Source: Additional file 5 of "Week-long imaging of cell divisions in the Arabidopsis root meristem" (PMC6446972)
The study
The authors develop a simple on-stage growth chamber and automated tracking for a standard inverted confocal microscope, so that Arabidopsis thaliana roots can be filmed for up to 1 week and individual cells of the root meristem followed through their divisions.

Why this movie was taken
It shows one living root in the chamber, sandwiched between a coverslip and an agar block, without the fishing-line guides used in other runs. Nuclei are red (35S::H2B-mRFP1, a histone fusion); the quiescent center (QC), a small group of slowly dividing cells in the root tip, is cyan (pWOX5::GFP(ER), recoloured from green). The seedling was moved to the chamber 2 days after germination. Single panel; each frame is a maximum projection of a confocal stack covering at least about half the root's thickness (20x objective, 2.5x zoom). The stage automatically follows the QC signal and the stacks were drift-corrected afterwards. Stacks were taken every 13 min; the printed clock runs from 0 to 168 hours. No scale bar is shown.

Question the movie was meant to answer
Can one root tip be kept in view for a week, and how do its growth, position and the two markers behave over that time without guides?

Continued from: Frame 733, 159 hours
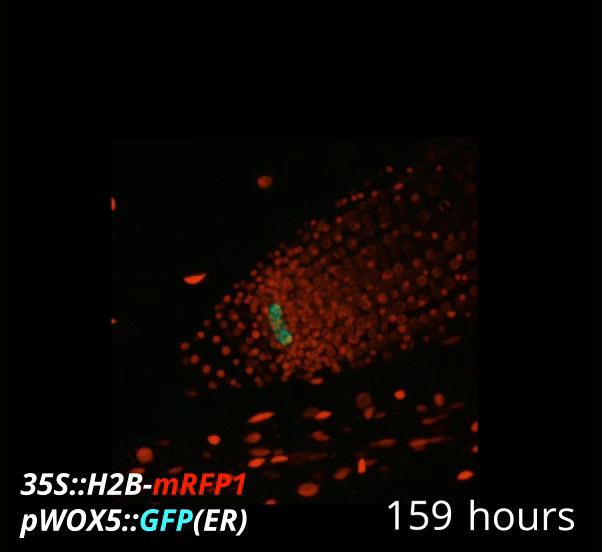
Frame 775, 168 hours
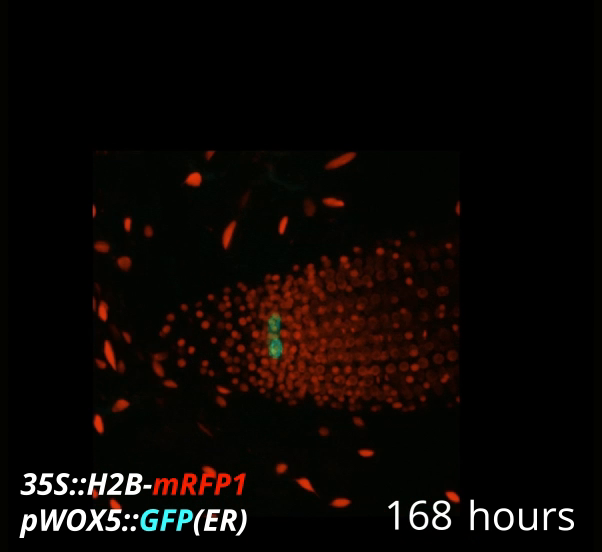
The root ends the week still advancing, but a sudden sideways slip interrupts what was otherwise a nearly straight run. From 159 to 164 hours the tip bends only 10 to 15 degrees in the coil's usual sense, with its probable older tissue along the outer flank. At 165 hours nuclei and WOX5 patch look stretched across the axis. When they recover less than half an hour later, the tip points about 20 degrees further round, the older files have gone from beside its outer flank, and other spindle-shaped nuclei and hair-like outlines lie on its inner side. The root has therefore moved sideways, toward the inside of its coil, while the stack was being scanned; the cells were not deformed. Pressure against the older root or its hairs may have built up and been released, a guess.

The tip then swings back about 15 degrees by 168 hours as it grows on at about half a meristem width per hour, toward spindle-shaped nuclei lying across its path. Such an approach has usually preceded a turn, but the movie stops before testing that.

The WOX5 domain ends as two adjacent cells with dark nuclei, the cap keeps its taper, meristem files are clear, and a crosswise bar at 168 hours is probably a metaphase plate. Unguided, the root wanders and coils, yet its QC and cell production persist all week.

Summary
The root tip renews itself while growing forward. The QC, marked by WOX5, lies between a dividing meristem and a cap that is replaced as outer cells are lost. In other work, the QC maintains the surrounding stem cells, while meristem daughters elongate further shootward and drive the tip ahead.

At 0 hours this organisation is intact. The tip swings one way and back by 33 hours, shedding loose flank cells, then turns mainly in one sense for the rest of the week, nearly five full turns, alternating fast turns with straighter runs and small counter-swings, the clearest at 115 hours. Distal cap nuclei disappear between 48 and 59 hours, probably with an outer layer, and a QC cell divides at about 60 hours, seen in a closer view of this root. From 66 hours the root meets long, differentiated cells, probably its own older tissue, and coils beside them. Unequal elongation out of view probably bends it, with hairs or older tissue guiding it. Its advance slows from about 127 hours. It slips sideways at 165 hours and ends on a nearly straight run. Probable mitotic figures recur to 168 hours, and WOX5 expression stays confined to the QC position.

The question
Yes: this movie clearly shows that one unguided root tip can be kept in view for a week, with QC, cap and meristem present to 168 hours. Growth persists but slows: measured against its older tissue, the tip advances about 1.2 meristem widths per hour from 68 to 105 hours, about 0.9 to 127, and about half a width per hour afterwards. Growth before 66 hours has no such reference, and absolute rates need a scale bar. Direction is not stable, whereas the fishing-line-guided root of the same study keeps roughly one heading for 72 hours. Neither marker simply fades: nuclei lose about a third of their signal by 24 hours and WOX5 about three quarters by 31 to 51 hours, then both return to about their starting levels late in the week. Bleaching, imaging depth and expression cannot be separated. The fainter end of the WOX5 band switches flank as the root reverses heading, so much of its changing shape is viewing geometry.

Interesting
First, the straighter runs share nearly one line, within about 20 degrees, with the tip heading alternately each way. Those near 46 and 63 hours came before any neighbour was in view, so contact cannot be what starts the rhythm; once the loop exists, the tip must meet its own older bend at each end, which confounds contact with cause. In other work, Arabidopsis roots coil to one side on horizontal plates [PMC7288464], so an intrinsic bias is plausible, and a slight slope of the chamber could supply the line. Rotating the chamber, hairless mutants and a wider view would test this. I am confident of the pattern, not of the cause.

Second, distal cap nuclei vanish between 48 and 59 hours while a faint outline of the layer stays attached, leaving a rounded cap that is long again later. This could be programmed loss and renewal of a cap layer, with moderate confidence because tilt also changes cap length. A cell-death reporter, a membrane marker and mutants in cap cell death, such as *smb*, would test it.

Third, the slowing from 127 hours begins as the tip reaches older tissue across its path, and at 165 hours the root slips sideways away from that tissue. Crowding inside its own coil may resist growth, but accumulated light or an ageing chamber would slow it too; confidence is low. Comparing a guided root of the same age, or one imaged only late, would decide.

